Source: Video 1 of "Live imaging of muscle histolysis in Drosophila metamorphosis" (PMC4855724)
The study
The authors film abdominal muscles in living Drosophila prepupae and pupae and perturb single genes in muscle (Mef2-GAL4 driver) to test which genes influence the fate of larval muscles during metamorphosis.

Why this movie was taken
It compares a control with three perturbations. Four panels: top left, control RNAi (Chromator shRNA); top right, TOR-DN (overexpressed TOR-TED fragment, described as dominant negative); bottom left, Rm62 RNAi (an RNA helicase); bottom right, Cp1 RNAi (a lysosomal cathepsin-L homolog). Green: MHC-tau-GFP, muscle cytoplasm. Red: histone-mKO, muscle nuclei. Dorsal views, anterior left, showing part of the thorax and abdominal segments A1 to A4. Larval dorsal muscles include external obliques (DEOMs, nearer the surface) and internal obliques (DIOMs, deeper). Frames are maximum projections of confocal stacks taken every 30 min at 22 °C. The printed clock gives hours:minutes relative to the onset of head eversion (negative = prepupa), from -6:00 to +99:30. No scale bar is visible in the frames supplied.

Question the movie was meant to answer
How do the shape, integrity and nuclei of the abdominal muscles change over metamorphosis, and when and how does each perturbation differ from control, if at all?

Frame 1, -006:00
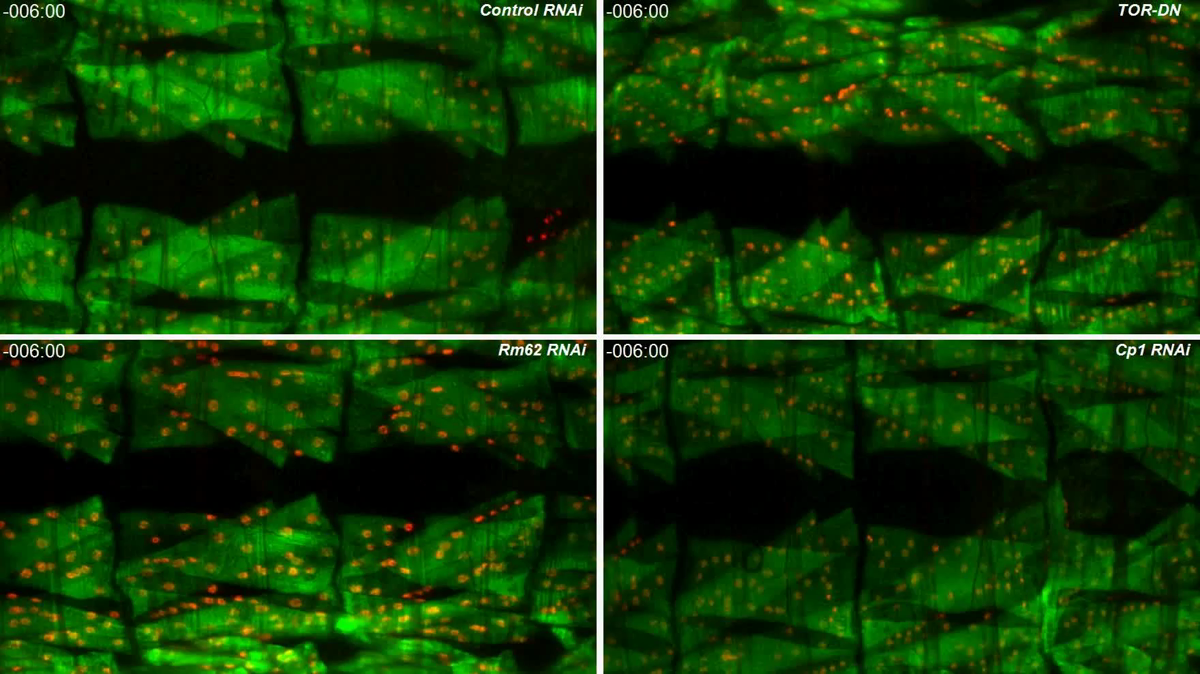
These are larval body-wall muscles: flat, multinucleate fibres, each a single syncytium spanning one segment and anchored at both ends to the epidermis at the segment borders. External obliques overlie internal obliques, and together they drove larval crawling. From other work, ecdysone pulses at metamorphosis split their fates: the DEOMs die, the most medial set between about 8 and 12 h after puparium formation and the next set by 24 h [PMC6030163], while most DIOMs survive, remodel into temporary pupal muscles and die after the adult emerges. The perturbations probe that choice and remodelling, targeting growth and autophagy control (TOR), RNA regulation (Rm62) and lysosomal proteolysis (Cp1).

Six hours before head eversion, the larval pattern is still largely in place in all four animals. MHC-tau-GFP fills broad, overlapping oblique sheets that end sharply at the segment borders and leave the dorsal midline free of labelled muscle. Histone-mKO marks nuclei spread through the fibres, many ring-shaped, probably because a large nucleolus excludes chromatin. In the control, a cluster of small, compact nuclei without MHC lies in a gap between fibres beside the midline. They could be left from a fibre already lost, or belong to cells that use the Mef2 driver but make no MHC, such as adult myoblasts.

Rm62 RNAi nuclei look large and bright. TOR-DN segments are about three quarters as long as control if the panels share a magnification, yet their nuclei are about control size, so the fibres are short rather than small-nucleated. These may be early growth effects, but single animals without a scale bar cannot establish that.

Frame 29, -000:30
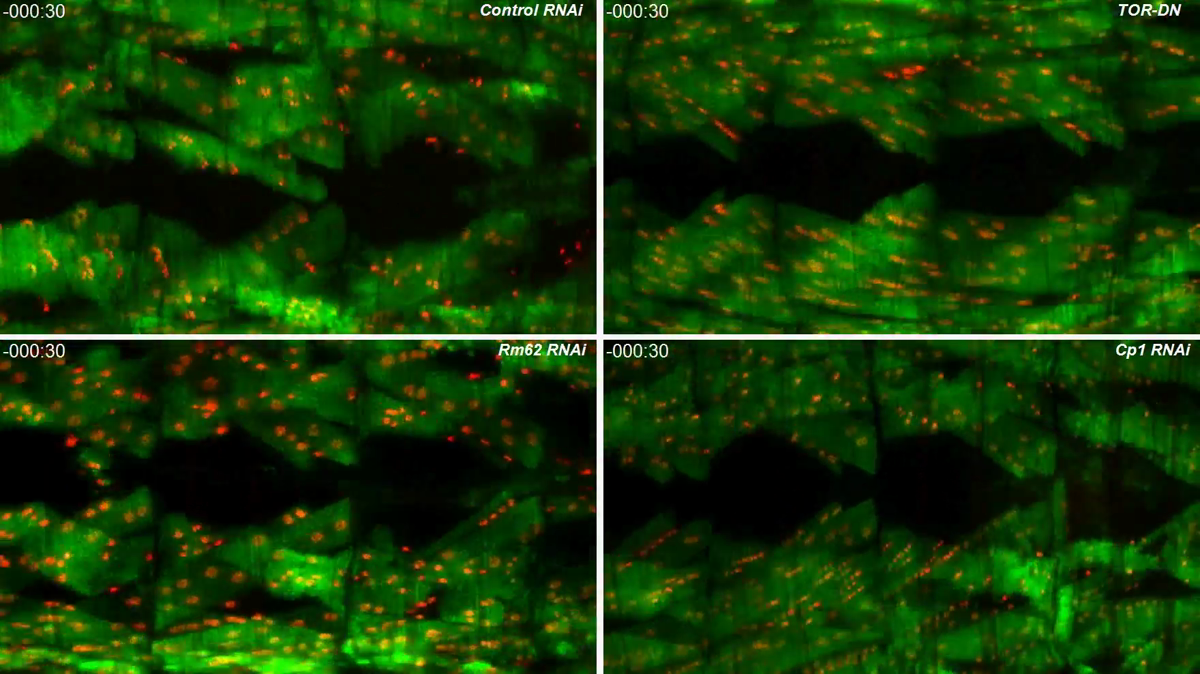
The external obliques are starting to come apart in the control, just ahead of head eversion. For about four hours the fibres barely change. Then, from about -2:00 to -1:30, some fibres draw in and brighten as MHC-tau-GFP concentrates, and their nuclei bunch together. By -0:30 several sheets have opened gaps or shortened into bright clumps, while others still span their segment, and a narrow fibre lies bare beside the midline, probably a persisting internal oblique uncovered by DEOM retraction. Detachment and collapse of the contractile apparatus, driven by ecdysone-triggered death, would explain this, although a transient contraction could add to it. The MHC-free nuclei beside the midline stay small and compact, so they are not an ongoing breakdown.

Rm62 RNAi muscles show a similar bright clump and crowded nuclei, so DEOM breakdown is at least starting. Cp1 RNAi had a bright strip at one posterior segment border from the outset; bright muscle beside it spreads from about -1:30, while most sheets hold. TOR-DN sheets remain largely continuous, suggesting delay. Its streaked nuclei, and the dotted nuclear rows in Cp1, may be body movement during the z-stack rather than true nuclear alignment.

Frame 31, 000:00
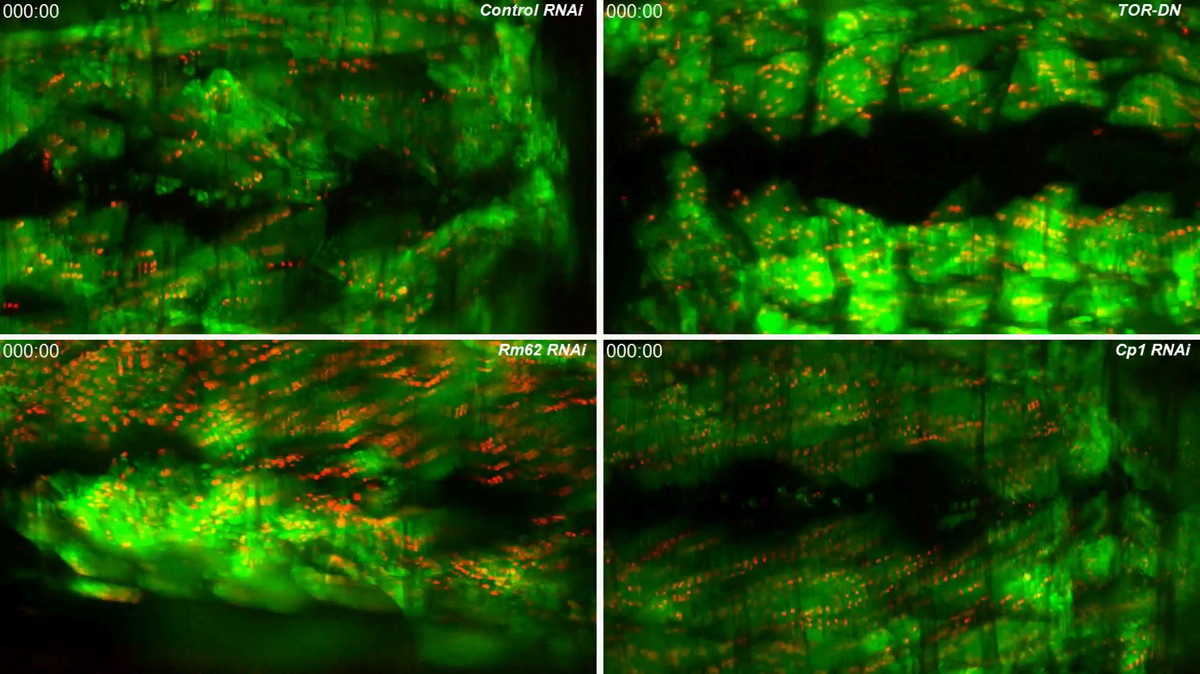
Head eversion begins, and the muscles are now doing mechanical work. From other work, an air bubble expelled from the abdomen is pushed first behind and then in front of the animal by its movements, while waves of body-wall contraction drive hemolymph forward and raise anterior pressure [PMC8331185]. All four abdomens shift or deform within this single 30-minute step, too abrupt for growth or histolysis alone. In the control, the rear of the muscle field has been pulled forward into view, leaving a dark space behind it, as expected if the posterior abdomen is contracting and air lies behind the body.

TOR-DN shows shortening most clearly: its long sheets become compact, bulging blocks, with MHC-tau-GFP brighter and nuclei crowded as each fibre's contents pack into less length. The muscles therefore still contract, and their clean, continuous edges suggest that DEOM breakdown lags. In Rm62 RNAi the body bends or rolls, heaping bright muscle on one side, so brightness there cannot be read as degeneration. Control muscle looks ragged, and small MHC-positive specks line the midline in control and Cp1 RNAi, possibly shed muscle fragments, though a row of similar specks may be one fragment captured repeatedly.

Repeated dots, now also in control, are probably the same nuclei captured several times as the animal moved during the stack, so nuclear number and arrangement cannot be compared here.

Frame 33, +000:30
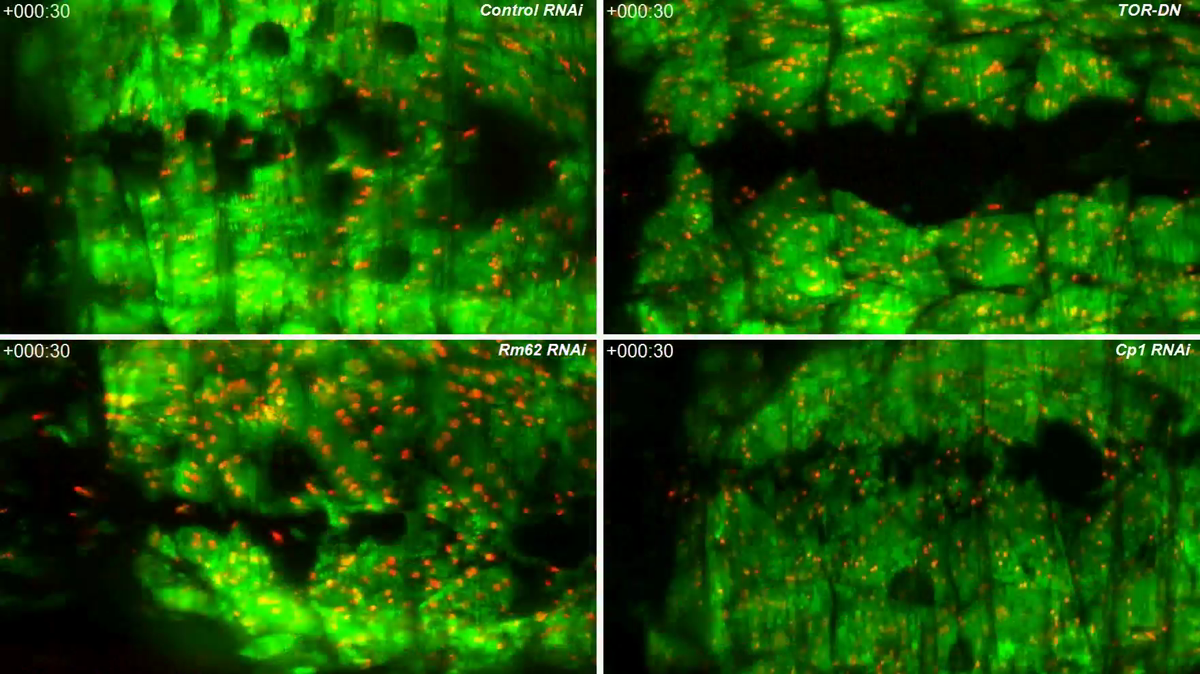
The abdomens of the control, Rm62 RNAi and Cp1 RNAi animals have now shortened, as TOR-DN had half an hour earlier. In all three, the muscle field has pulled back from the anterior edge, exposing a dark, probably thoracic, region, and segment borders in control and Cp1 now divide compact blocks. From other work, control internal obliques end head eversion at about 53% of their prepupal length [PMC4785973], and abdominal contraction drives fluid forward, which fits this change. TOR-DN muscles change little in form, and their front edge has barely moved back.

Control MHC-tau-GFP is bright and widespread because contraction packs the fibres together. This also hides the external obliques that had begun to draw in, so brightness now says little about breakdown. Muscle lies closer to the midline in these three animals, whereas TOR-DN keeps a broad bare strip. The rounded gaps may be displaced fat tissue or trapped gas.

Rm62 nuclei still look large, now with less motion streaking. Scattered anterior nuclei with little MHC could belong to dying fibres or adult muscle precursors.

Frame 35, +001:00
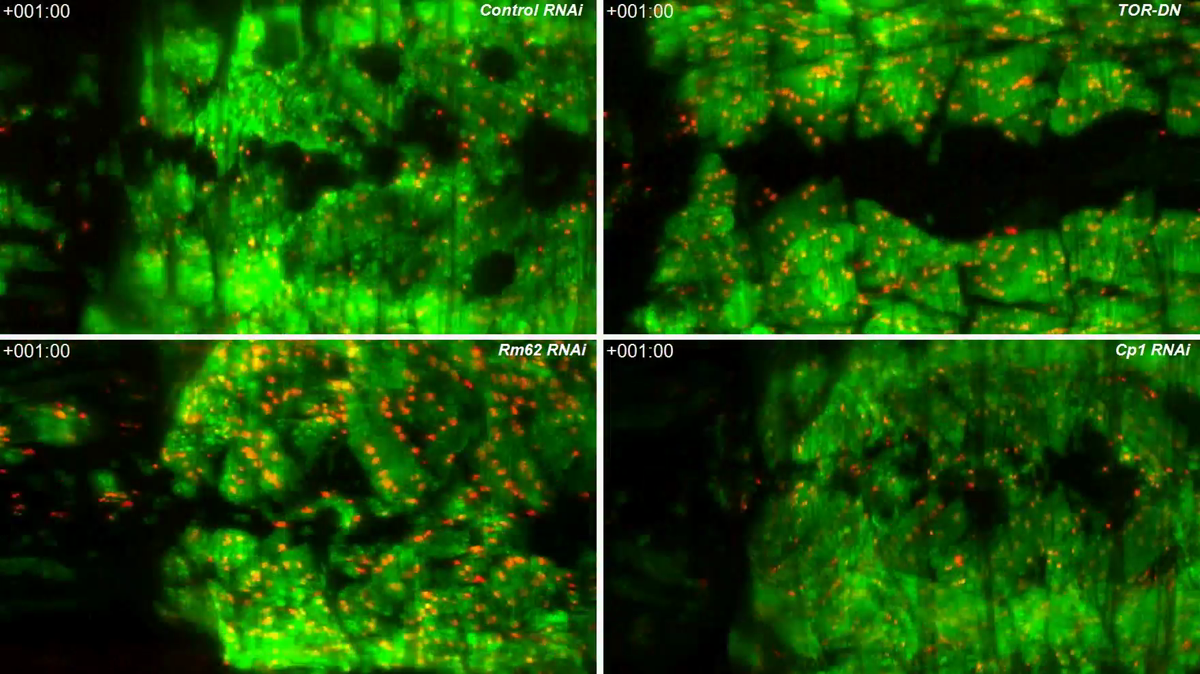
Head eversion movements are settling, with the abdomens left displaced backward, and some fibres are beginning to lose their sheet form. In the control, Rm62 RNAi and Cp1 RNAi, the muscle field has withdrawn further from the front, widening the dark thoracic zone, where dim MHC-tau-GFP fibres and some nuclei now show, probably thoracic muscle. Control nuclei have changed from streaks to compact dots, so the animal moved less during this stack.

With less blur, MHC-tau-GFP looks granular at the anterior of the control and Rm62 muscle fields. Rm62 muscle also forms rounded lobes beside the midline, with an intact oblique band behind them. This could be early DEOM fragmentation over a persisting DIOM, though contracted, buckled fibres could look similar. Cp1 muscle is ragged around its midline gaps but otherwise continuous.

TOR-DN blocks keep their shape, sharp edges and segment borders while sliding back only slightly, so its thorax is hardly uncovered. That supports delayed breakdown and suggests a slower displacement, although one animal cannot separate delay from survival.

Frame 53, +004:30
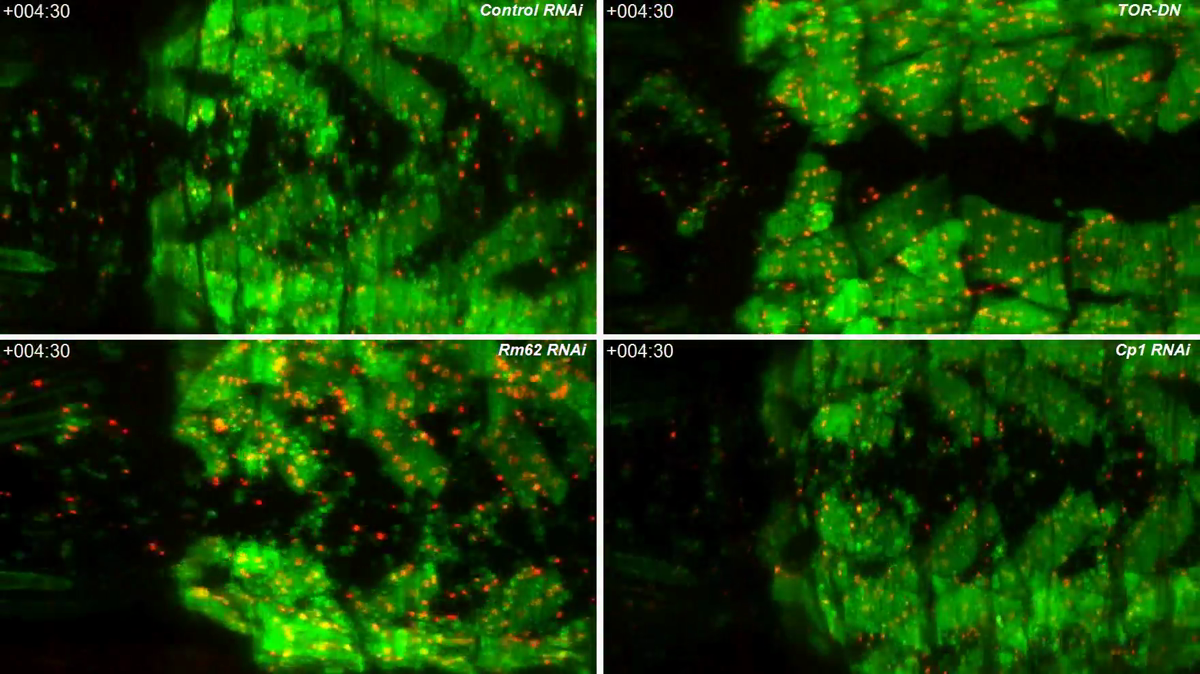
The external obliques are now breaking up in the control, Rm62 RNAi and Cp1 RNAi animals, uncovering the deeper internal obliques. Continuous sheets become granular clumps, gaps open between about +1:30 and +3:30, and smooth MHC-tau-GFP bands remain, slanting toward the midline in segmental series. This selective loss, while neighbouring bands keep their edges and nuclei, favours histolysis over the buckling I considered earlier. Ragged clumps persist at the anterior of the abdomen, so clearance is incomplete.

MHC-positive specks and nuclei with little MHC scatter along the midline, and specks also fill the control thorax. They are probably fibre fragments, drifting in hemolymph or engulfed by hemocytes, which are unlabelled here; some nuclei may instead be adult myoblasts. Cp1 bands emerge only slightly later, so Cp1 knockdown does not block this step. Rm62 nuclei stay conspicuously large.

The other three abdomens stop shifting by about +2:00, but the whole TOR-DN muscle field keeps sliding backward, by most of a prepupal segment length since +0:30. Its thorax comes into view late, carrying a ragged ring of granular MHC and nuclei, probably larval muscle already breaking down. Its abdominal muscles keep broad, nucleated blocks with a few bright lobes, so the delay is strongest there. Displacement after head eversion is therefore prolonged too, perhaps because these short muscles push less effectively.

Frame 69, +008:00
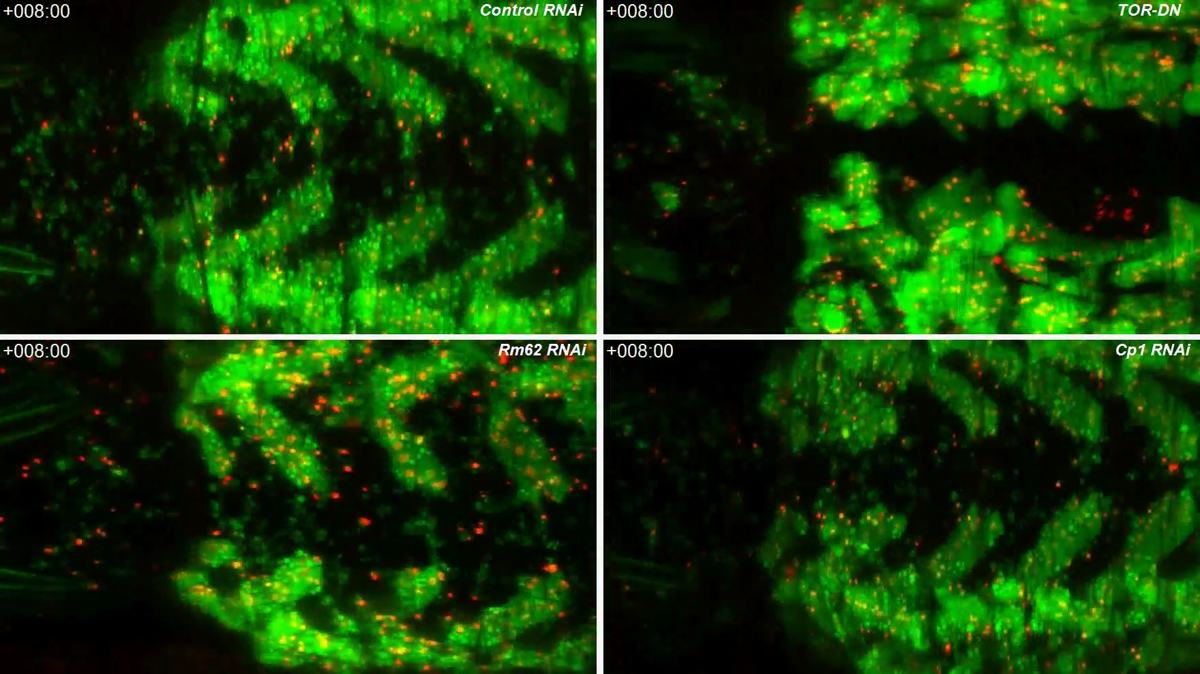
The control is clearing its dead external obliques while the internal obliques persist. Ragged anterior clumps in the control shrink, mostly by about +6:30, leaving nucleated bands in paired, midline-slanting series. MHC-positive specks remain in the midline and thorax, so fibres are disassembled faster than their debris is removed, probably by hemocytes. Cp1 RNAi follows a similar course: its anterior clump dims and turns granular, so the cathepsin is not obviously needed for this bulk removal. Rm62 RNAi also sheds material around its large-nucleated bands, though less tidily on one side.

TOR-DN abdominal muscles are now breaking up too, which favours delay over outright DEOM survival. Their backward slide ends by about +7:00. From about +5:30, bright lobes enlarge and fibres pull into rounded masses, opening gaps. A posterior fibre edge withdraws from the midline, uncovering a cluster of nuclei with almost no surrounding MHC. Detachment and recoil would concentrate MHC-tau-GFP this way. Those nuclei may have been left behind by the fibre or belong to MHC-negative cells beneath it, like the similar cluster seen in the control prepupa. Little fine debris appears in the abdomen, so fragmentation lags retraction. In the TOR-DN thorax, by contrast, the granular ring falls apart into clumps and specks, so larval muscle can fragment there.

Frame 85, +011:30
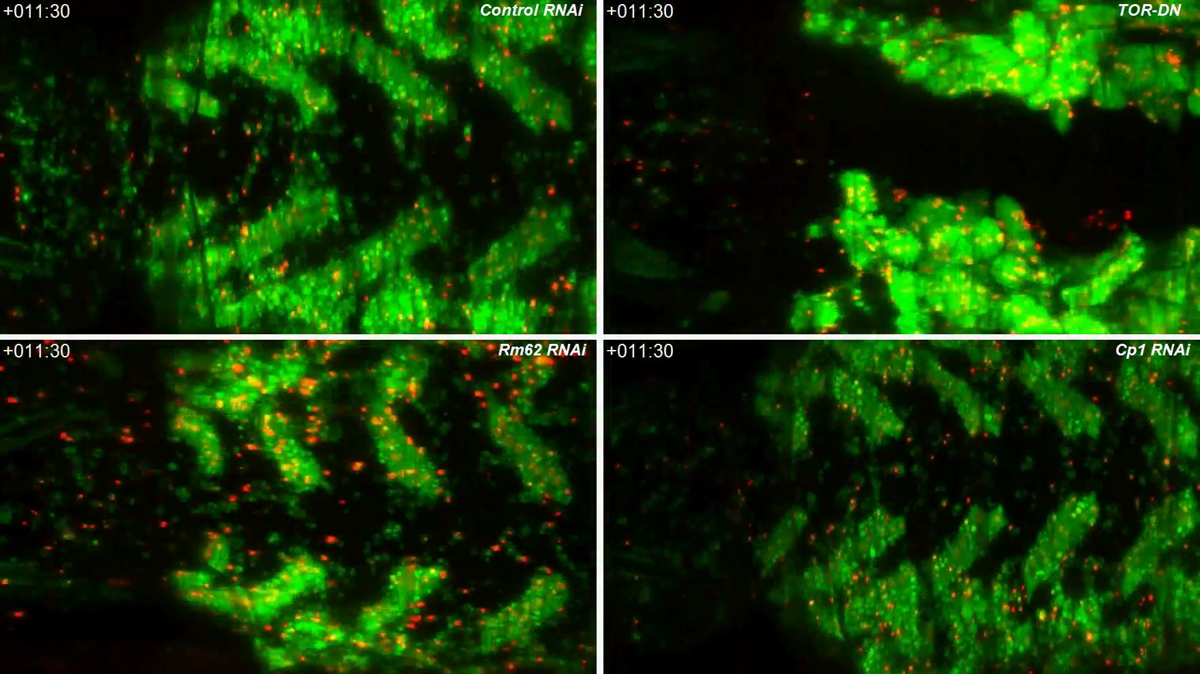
The TOR-DN muscles are now losing their hold rather than dissolving. They change slowly until about +10:00. Then a posterior fibre mass abruptly shifts and brightens, and by +11:30 muscle on the opposite side has drawn away from the midline and the anterior abdomen. The facing anterior muscle stays put, so a simple body roll is unlikely; tendon detachment and recoil, perhaps with contraction, fits better. MHC-tau-GFP stays bright in smooth, rounded, nucleated lumps with few fragments, so breakdown still lags retraction. The MHC-poor nuclei hold their place as nearby muscle moves, so they are no longer carried by that fibre, whatever their origin.

In the other three animals, internal obliques persist while remnants around them are cleared. Cp1 RNAi bands become better separated anteriorly, again arguing against a block in clearance. Rm62 RNAi bands appear narrower than at +8:00, with large, crowded nuclei, possibly early atrophy. Control bands change little, and midline specks remain.

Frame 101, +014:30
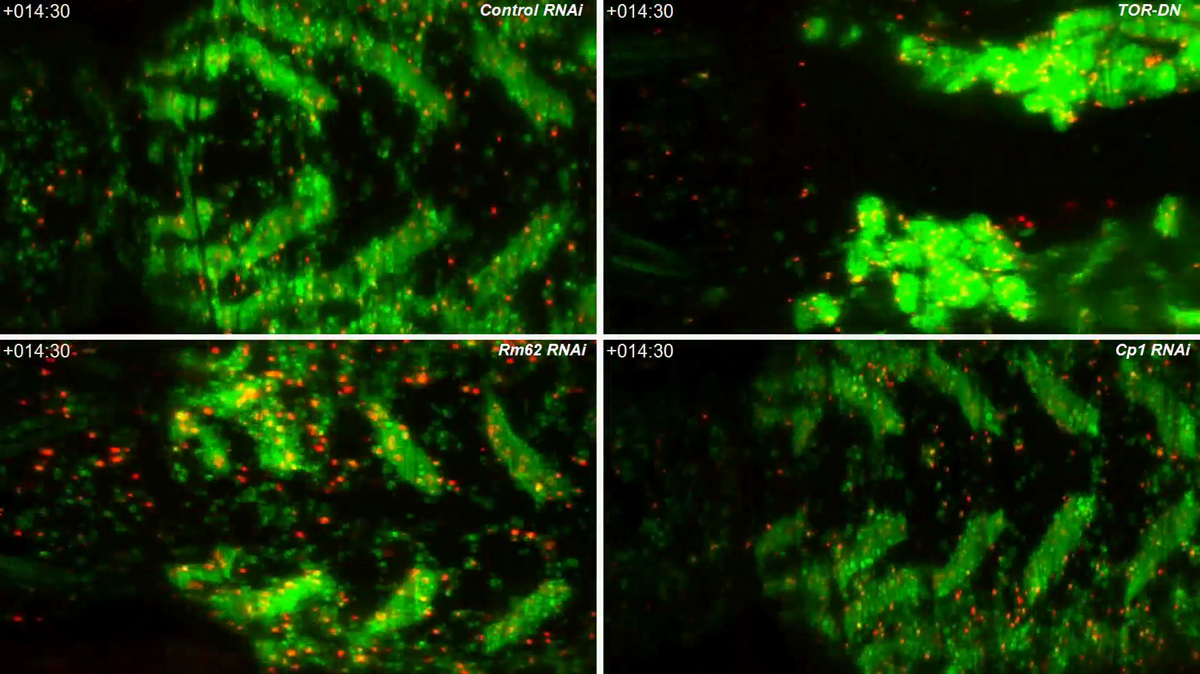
The TOR-DN animal is now losing muscle without revealing the intact internal obliques seen in the others, so its defect probably goes beyond delayed DEOM breakdown. A posterior fibre mass shortens into a block by +13:00, thins to a strand by +13:30, and is a faint trace by +14:30. This looks more like tearing or recoil than slow atrophy. Its neighbours contract into a tight, nucleated anterior cluster, and small lumps separate at the front of the opposite mass. Few specks are shed. The haze left behind could be leaked MHC-tau-GFP or muscle out of focus. DIOMs may be caught in the collapse, though they could also lie deeper.

The MHC-poor nuclei now dim and move forward with the collapsing muscle, so whatever holds them in place has been disturbed as well.

Control, Rm62 and Cp1 internal obliques stay anchored in series, with cleaner edges as surrounding remnants thin. Posterior Rm62 bands look slender, still consistent with early atrophy. Midline specks persist, so clearance remains incomplete.

